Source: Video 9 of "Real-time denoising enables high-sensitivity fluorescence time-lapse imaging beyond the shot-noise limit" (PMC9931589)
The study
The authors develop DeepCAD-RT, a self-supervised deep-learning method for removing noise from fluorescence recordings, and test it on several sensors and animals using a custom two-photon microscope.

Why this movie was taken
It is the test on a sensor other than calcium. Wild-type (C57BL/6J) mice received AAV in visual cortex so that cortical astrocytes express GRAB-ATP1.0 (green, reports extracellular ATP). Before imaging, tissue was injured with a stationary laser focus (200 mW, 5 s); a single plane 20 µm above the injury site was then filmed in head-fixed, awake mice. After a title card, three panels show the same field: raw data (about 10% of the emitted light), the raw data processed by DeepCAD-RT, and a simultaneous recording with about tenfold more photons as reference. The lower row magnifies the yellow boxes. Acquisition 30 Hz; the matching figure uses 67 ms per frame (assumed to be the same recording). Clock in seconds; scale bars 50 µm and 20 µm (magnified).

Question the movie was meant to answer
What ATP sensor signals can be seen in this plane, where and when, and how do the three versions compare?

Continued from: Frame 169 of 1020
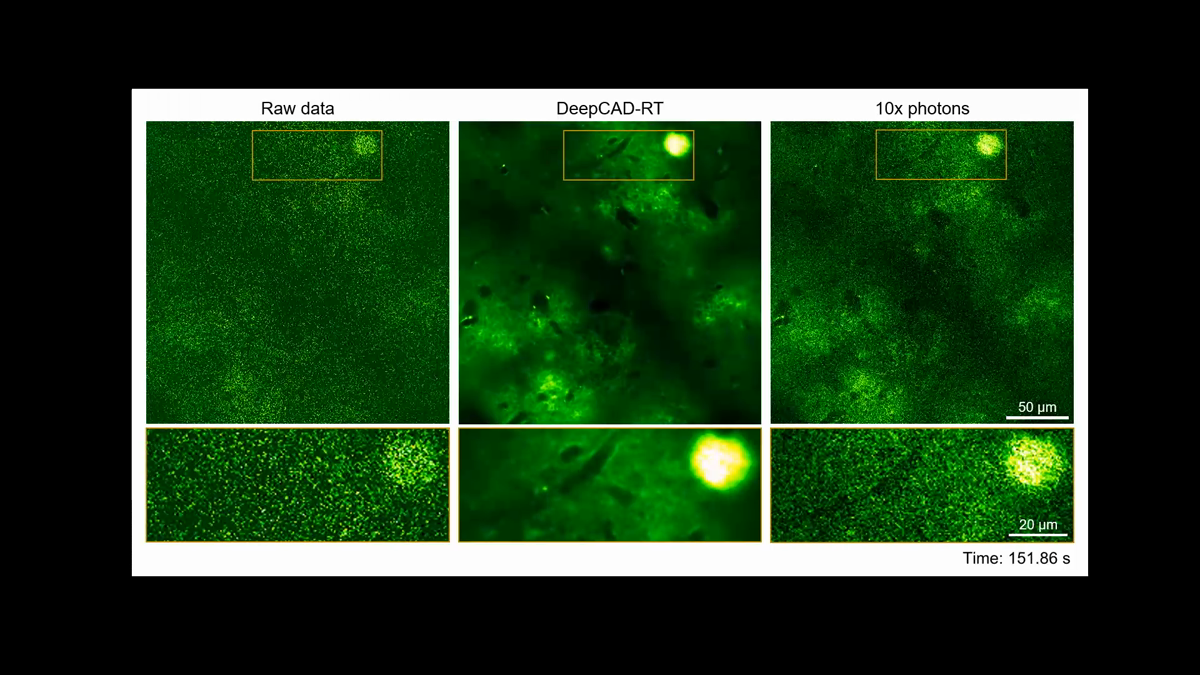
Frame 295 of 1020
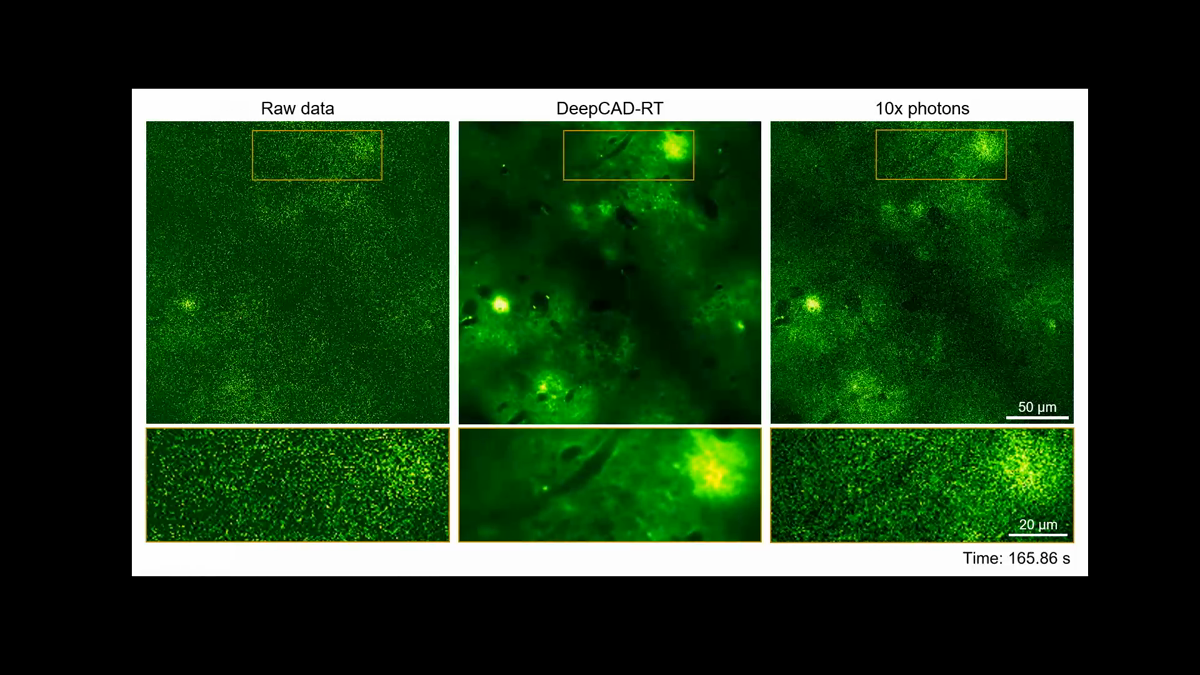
ATP release now looks like repeated, separate local events. At the first site the sensor dims to about half over 5.5 s, as nucleotide is diluted and broken down and the sensor lets go of it, then brightens again from about 158 s, reaching about 25 µm across by 159 s. That points to a second release from the same source. This second signal fades more slowly, still well above baseline 7 s later, so more ATP may have been released or a trickle may continue. As it fades, its edge turns ragged and notched, probably showing astrocyte processes and sensor-free gaps.

A second site, about 90 µm away, lights up at about 155 s and largely fades by 161 s. A flash about 10 µm wide fires at the edge of the field at 159.3 s and halves within 1.5 s. A third site, roughly 12 µm wide, and a much smaller one near that edge appear at about 162 s and persist. An already bright domain about 75 µm from the third site also gains signal from about 155 to 160 s. The high-photon reference confirms all of these, with no brightening in the tissue between. ATP diffusing from one site therefore probably does not trigger the next; a shared response to injury or spontaneous release both remain possible.

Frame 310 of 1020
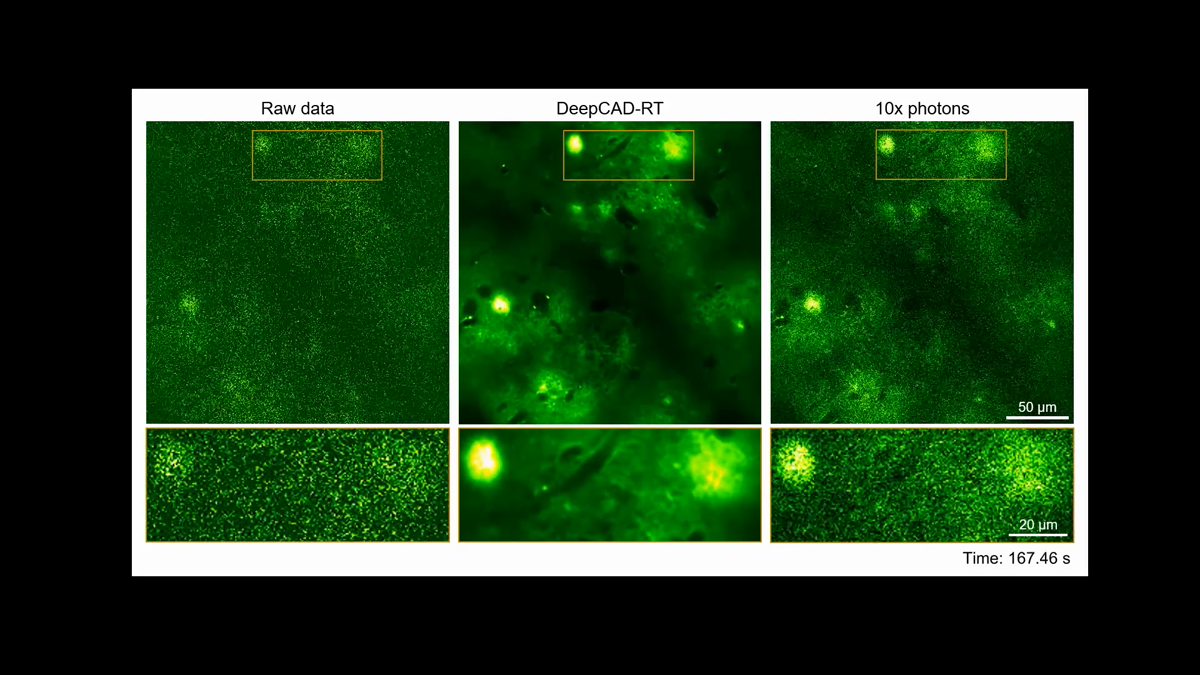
A fresh burst of ATP reaches astrocyte membranes across the probable capillary, about 80 µm from the first site. From almost nothing at 166.80 s, the sensor brightens strongly by 167.06 s and the patch grows to roughly 11 by 15 µm by 167.46 s, in the reference and as a grain cluster in the raw data. The fast rise and then slower widening repeat the first event's course, which favours a brief, near-point release followed by diffusion. The faint spot at 166.80 s, clear only in the denoised panel, may be the true onset or signal borrowed from neighbouring frames.

The oval outline could mean an elongated source or uneven extracellular paths. The first site keeps dimming slowly while the third stays bright, and no front crosses the tissue between them, so each site probably releases ATP locally. The burst lies about 65 µm from the second site, which has dimmed, so this is a different source rather than a repeat there.

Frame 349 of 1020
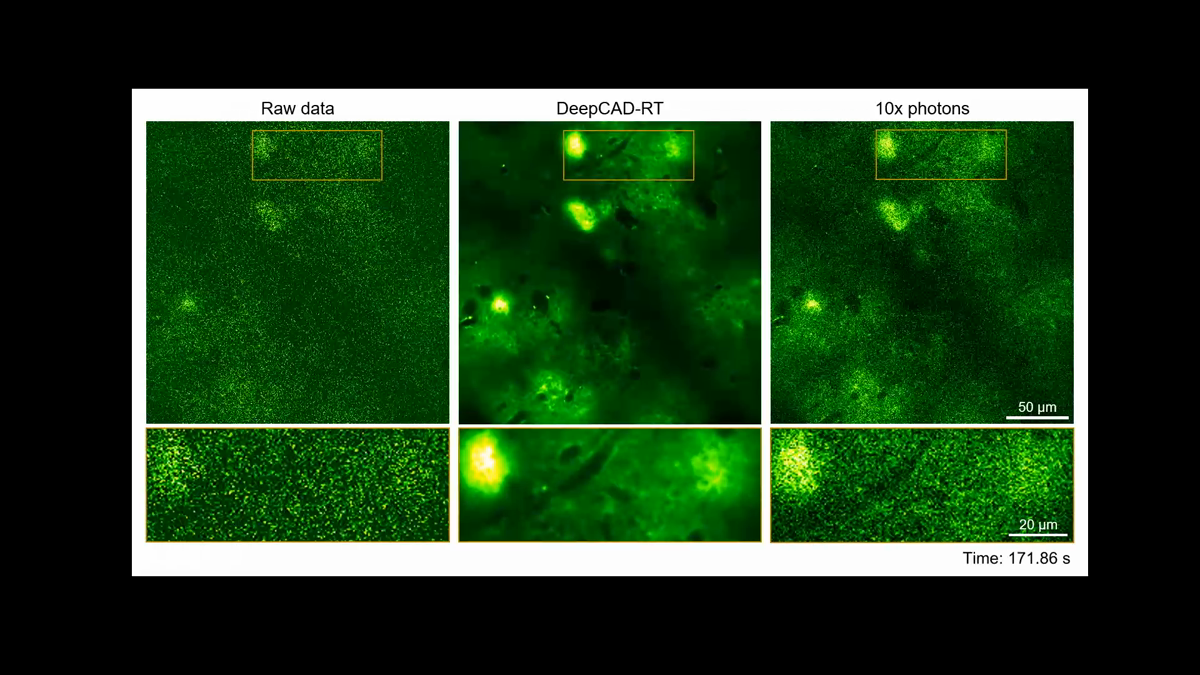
ATP is released beside the second site and then at the second site again. One of a pair of faint spots about 15 µm from it, and some 55 µm from the burst across the probable capillary, brightens from about 167.5 s and stays compact for almost 4 s. At 171.5 s a thin strand and a new bright point appear where the second site fired about 17 s earlier, and by 171.86 s one patch about 27 µm long covers both places, in the reference and the raw data too. Diffusion from the first spot should have spread more evenly and gradually, so the second site probably released again on its own. Its neighbour may have prompted it, perhaps along a shared process or vessel, but one case cannot show that.

The burst across the capillary widens to about 16 by 19 µm by 168.40 s, then barely grows and dims slowly at its edge. Dilution and breakdown have probably balanced its spread, unless some release continues. The first site keeps fading, the third shrinks slightly, and the small spot near the field's edge largely fades by about 171 s. Each site follows its own time course, which again argues against a wave from the wound.

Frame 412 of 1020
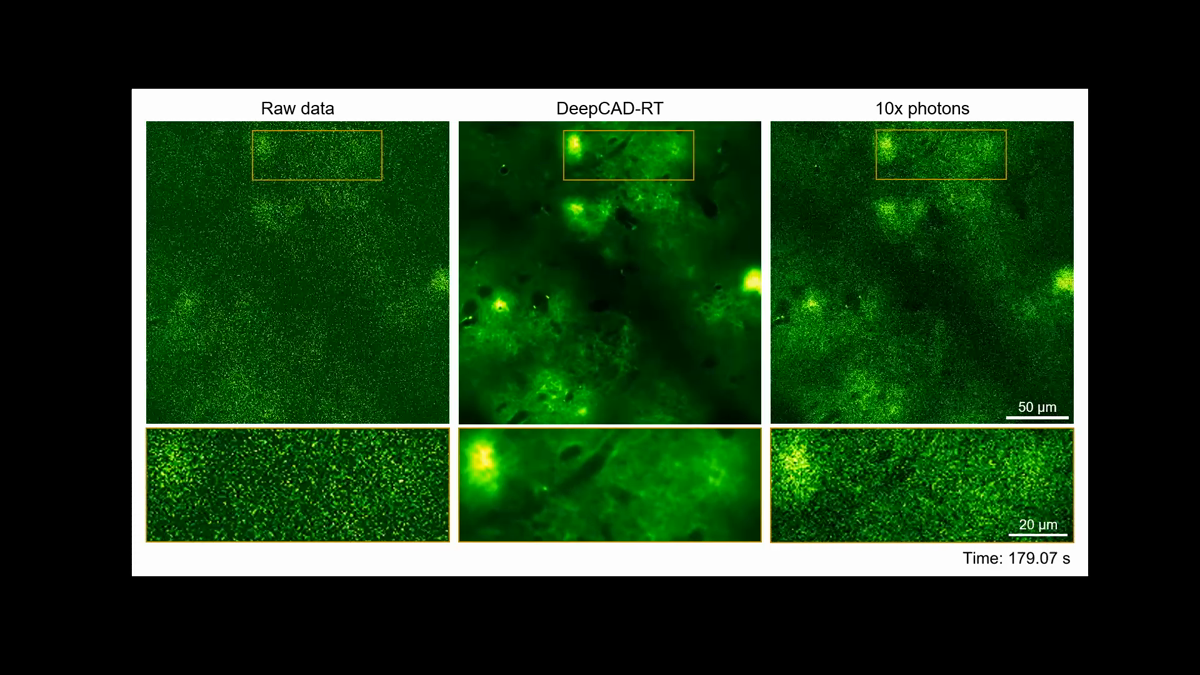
The edge site releases ATP again, roughly 200 µm from the third site. Sensor there brightens by 175.40 s, and the patch grows from about 12 µm to 20 µm by 177.73 s, then barely widens, in the reference as well as the denoised panel. That slowing again fits release followed by diffusion and breakdown. The flash at 159.3 s came from the same place but had halved within 1.5 s, while this one is still bright 4 s on. One source can evidently give short and long releases.

The second site and its neighbour spread sideways as one patch until about 174 s, then dim. The neighbour stays brightest, which supports two adjacent releases, with the neighbour perhaps still trickling. The burst across the probable capillary shrinks slowly and the first site nears baseline, while the third remains compact.

Two smaller signals also appear. A spot about 8 µm wide, some 25 µm from the probable capillary, flashes at about 172.8 s and halves in about 2 s. Another place, about 110 µm from the third site, brightens gradually over several seconds instead of jumping, more weakly in the reference, as a slow leak might. No front links the sites.

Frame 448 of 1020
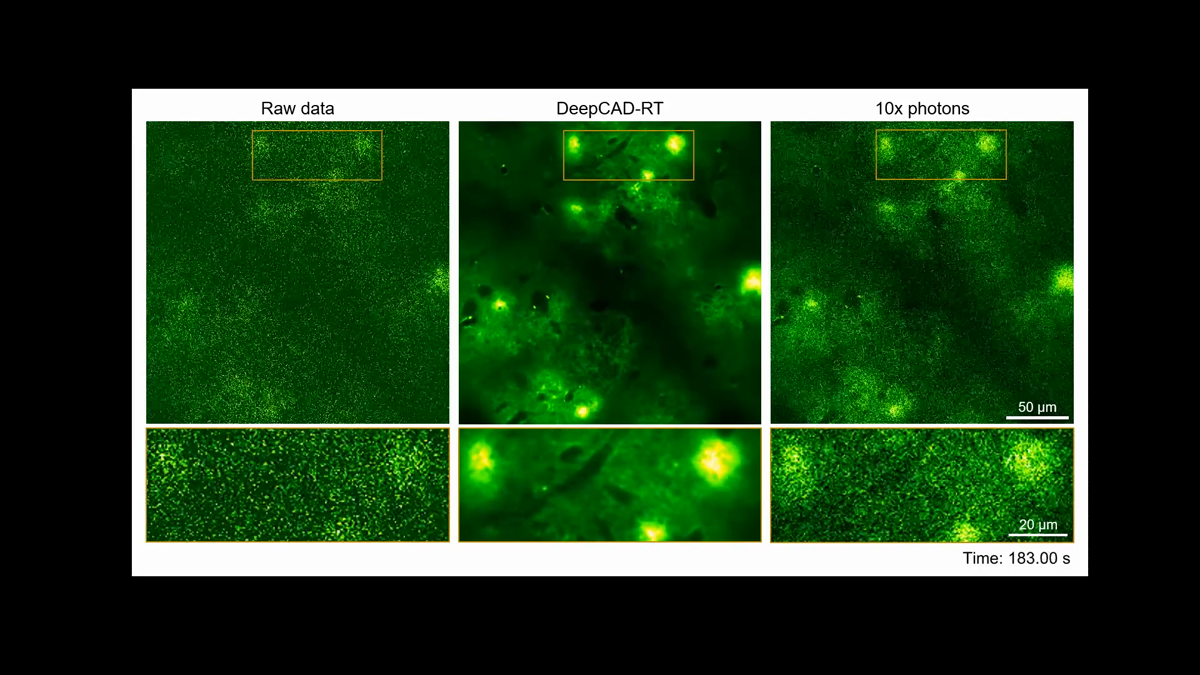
ATP release resumes at the first site and starts or steps up in two other areas, with onsets unusually close in time. The slow-starting source, roughly 110 µm from the compact third site, had been climbing for seconds and jumps at about 180 s. At about 180.6 s three places begin to brighten within a few tenths of a second: the first site, a compact spot about 30 µm from it, and a lobe about 10 µm from the slow-starting source. The reference confirms all three.

At the first site the sensor fills a patch about 17 µm wide by 183.00 s, over seconds rather than the half-second of its first release, so ATP is probably being supplied for longer. This third rise favours a persistent source that can fire again over one cell bursting once. The lobe fades while the slow-starting source stays bright, so two close sources are likely there.

ATP could not diffuse the 200 µm or more between the two groups so quickly. A shared trigger is possible, but so is coincidence. Meanwhile the burst across the probable capillary and the second site with its neighbour keep dimming, as ATP is cleared, and the edge site stays bright.

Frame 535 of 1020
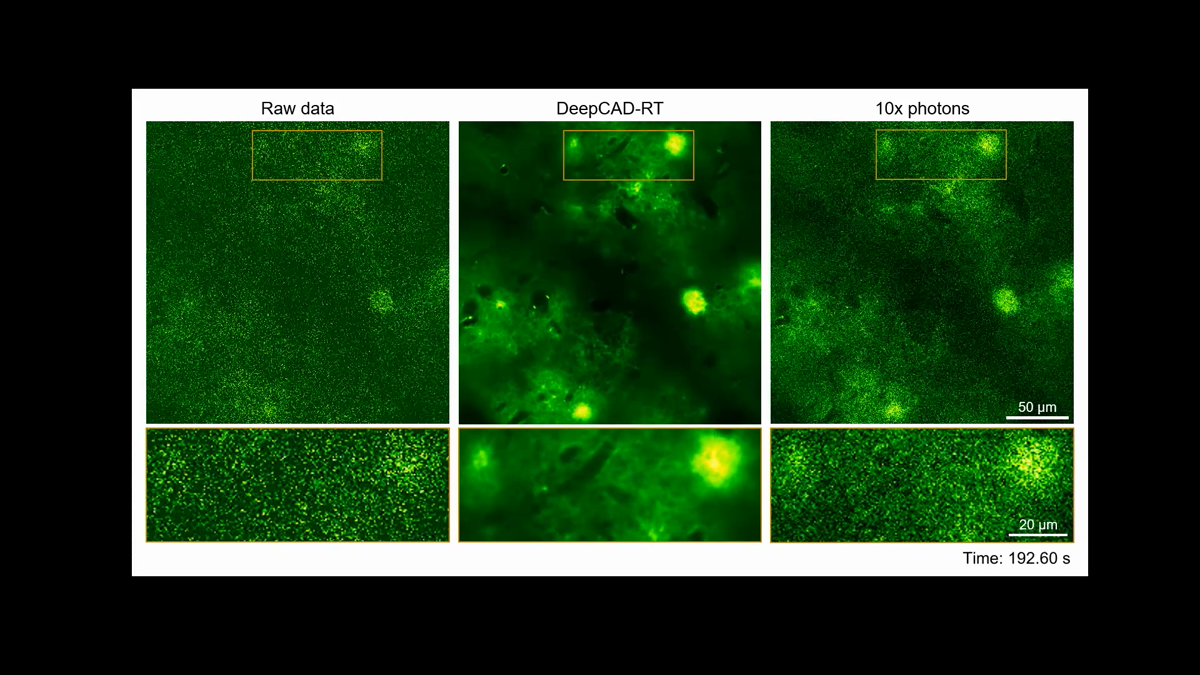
ATP is now being cleared at most active sites while release starts at a new place, about 50 µm from the edge site. Between 191.00 and 192.60 s, sensor there goes from near background to a patch roughly 20 µm wide, in the reference and even in the raw data. The edge site was already dimming and the tissue between stays dark, so a separate local source is more likely than spreading ATP. The patch lies at the margin of the broad dark band, so the astrocyte membrane there carries working sensor and light can reach it; weak expression or shadowing can only be partial there.

The first site widens from about 15 to 18 µm by 187 s, then loses about a quarter of its excess signal. The compact spot 30 µm away loses about two-thirds of its own by 189 s, leaving a ragged, longer-lived patch about 10 µm further on, probably a neighbouring source or fine astrocyte processes. Clearance alone should act similarly at both, so the first site probably released more ATP or is still leaking. The slow-starting source brightens once more between 185 and 187 s, another sign of repeated release, before it too dims. The burst across the probable capillary and the second site's neighbour fade toward baseline.

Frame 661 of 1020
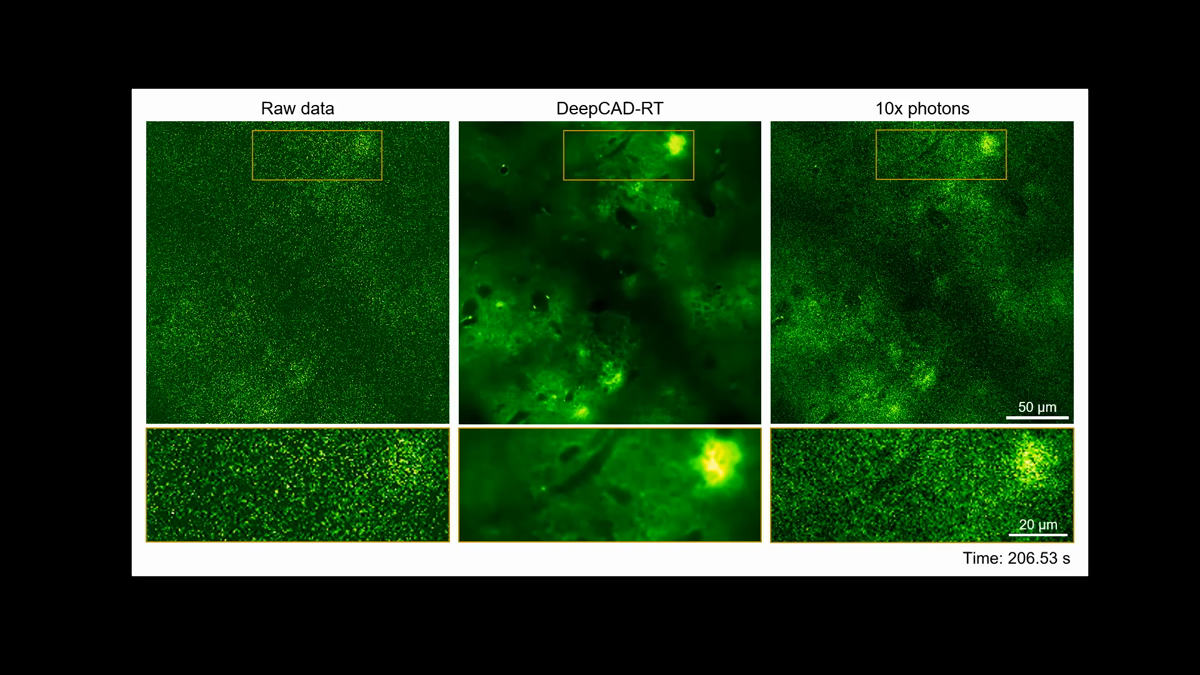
Extracellular ATP is being cleared at most sites while the first site holds its signal, so the sources differ in how long they release. The patch near the dark band loses its dense core by 195.00 s and breaks up into a dim branched mesh, probably astrocyte processes showing as nucleotide falls. The edge site and the burst across the probable capillary also fade toward baseline by about 200 s. Since the sensor can switch off within seconds here, the first site, bright for over 20 s with little spread or shrinkage, is probably still releasing ATP, steadily or in repeated puffs.

Two clear new sites appear, both confirmed in the reference. One, about 40 µm from the slowly dimming source that stepped up near 180 s, is compact by 199.40 s, then widens into a branched patch that persists. The other, about 12 µm wide inside the dark band, lights up at about 200.5 s and has lost half its signal by 204.7 s, suggesting a smaller, brief release. A smaller spot about 30 µm from the third site also flashes near 196 s, and a dim one slowly appears about 50 µm from the slow-starting source. Sensor-free gaps keep nearly the same contrast in the reference, so a focus shift is unlikely to have produced the branching.

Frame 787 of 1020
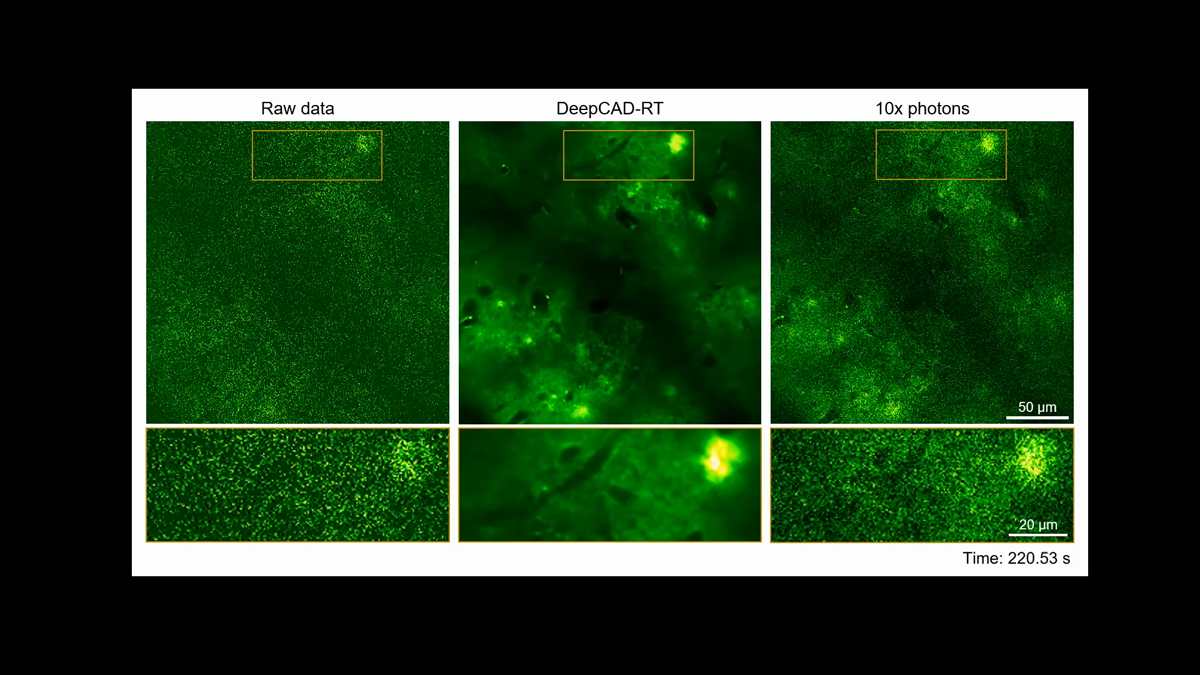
Most ATP signals are now fading, while two long-lived sources renew theirs. At the first site the patch narrows from about 15 to 12 µm and its core dims until about 219 s, then brightens again by 220.53 s without clearly widening. The source that stepped up near 180 s dims until about 212 s and then gains over the next 2 s. Modest top-ups of this kind favour the repeated puffs I suggested over a perfectly steady leak, although slight focus change could contribute.

The branched patch about 40 µm from that second source loses its bright core mostly between 211 and 216 s. A dim lacework remains, probably astrocyte processes seen as nucleotide is cleared. Because its neighbour brightens over the same seconds, loss of focus alone is an unlikely cause.

Three small releases start. One, about 50 µm from the first site, flashes at 215.2 s and halves in about 1 s. The next begins at about 216 s, some 35 µm from the third site, which has stayed lit since about 161 s. The last lights up by 220.53 s beside a sensor-free gap about 65 µm from the first site. All appear in the reference. With no front reaching any of them, they are probably new local sources.

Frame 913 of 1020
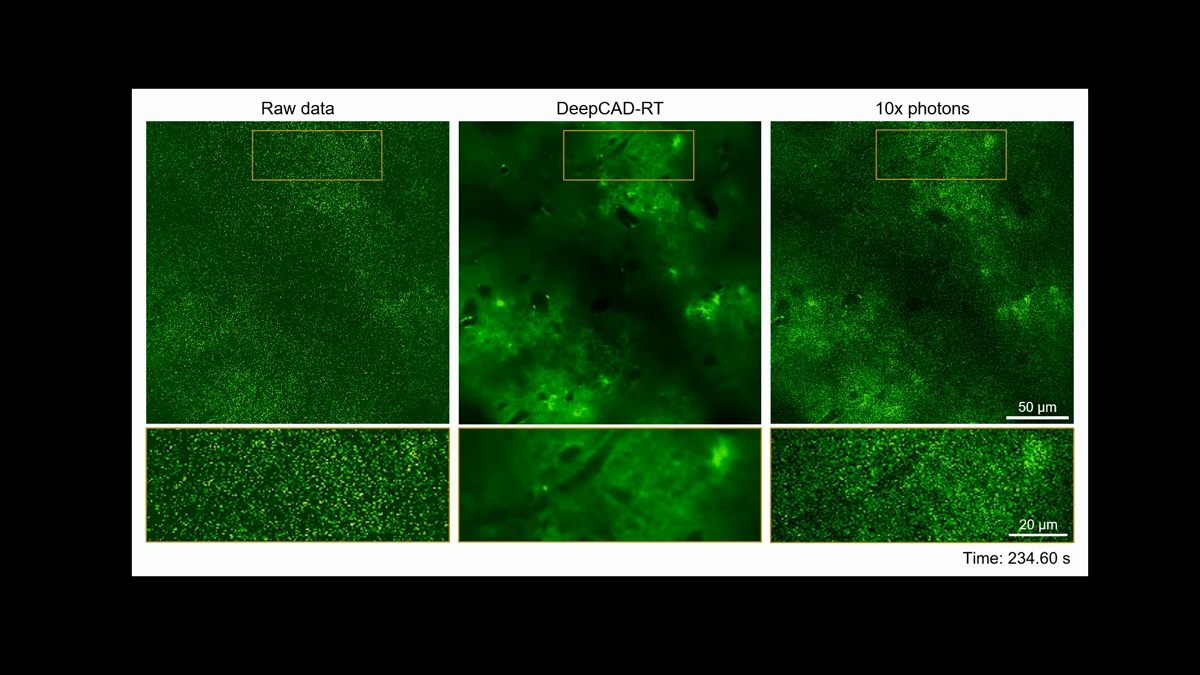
ATP at the first site is now being cleared faster than it is replaced, which ends the sustained release there for now. The sensor stays bright until about 223 s, then loses most of its excess signal by about 230 s in both the denoised panel and the reference. The slight rise from 232.27 to 234.60 s is too small to call another puff.

Meanwhile ATP is released about 130 µm away, beside the dark band. Absent at 223.07 s, the signal is a compact spot about 11 µm wide by 225.27 s and a lobed patch by 227.47 s. It reaches about 27 µm long by 229.87 s, then dims. The small dark holes inside are probably sensor-free profiles wrapped by astrocyte processes. Growth mainly to one side suggests a second adjacent source or uneven extracellular paths. The patch lies about 12 µm from the 191 s release, so it may be a repeat.

Smaller releases differ widely in length. One flashes at 221.6 s and halves in about 1 s, one about 55 µm from the first site stays lit from 223.6 to about 231 s, and one about 40 µm from the dark-band patch appears near 232 s and persists. The small source beside the sensor-free gap has faded, and the one that stepped up near 180 s weakens. No front links the sites.

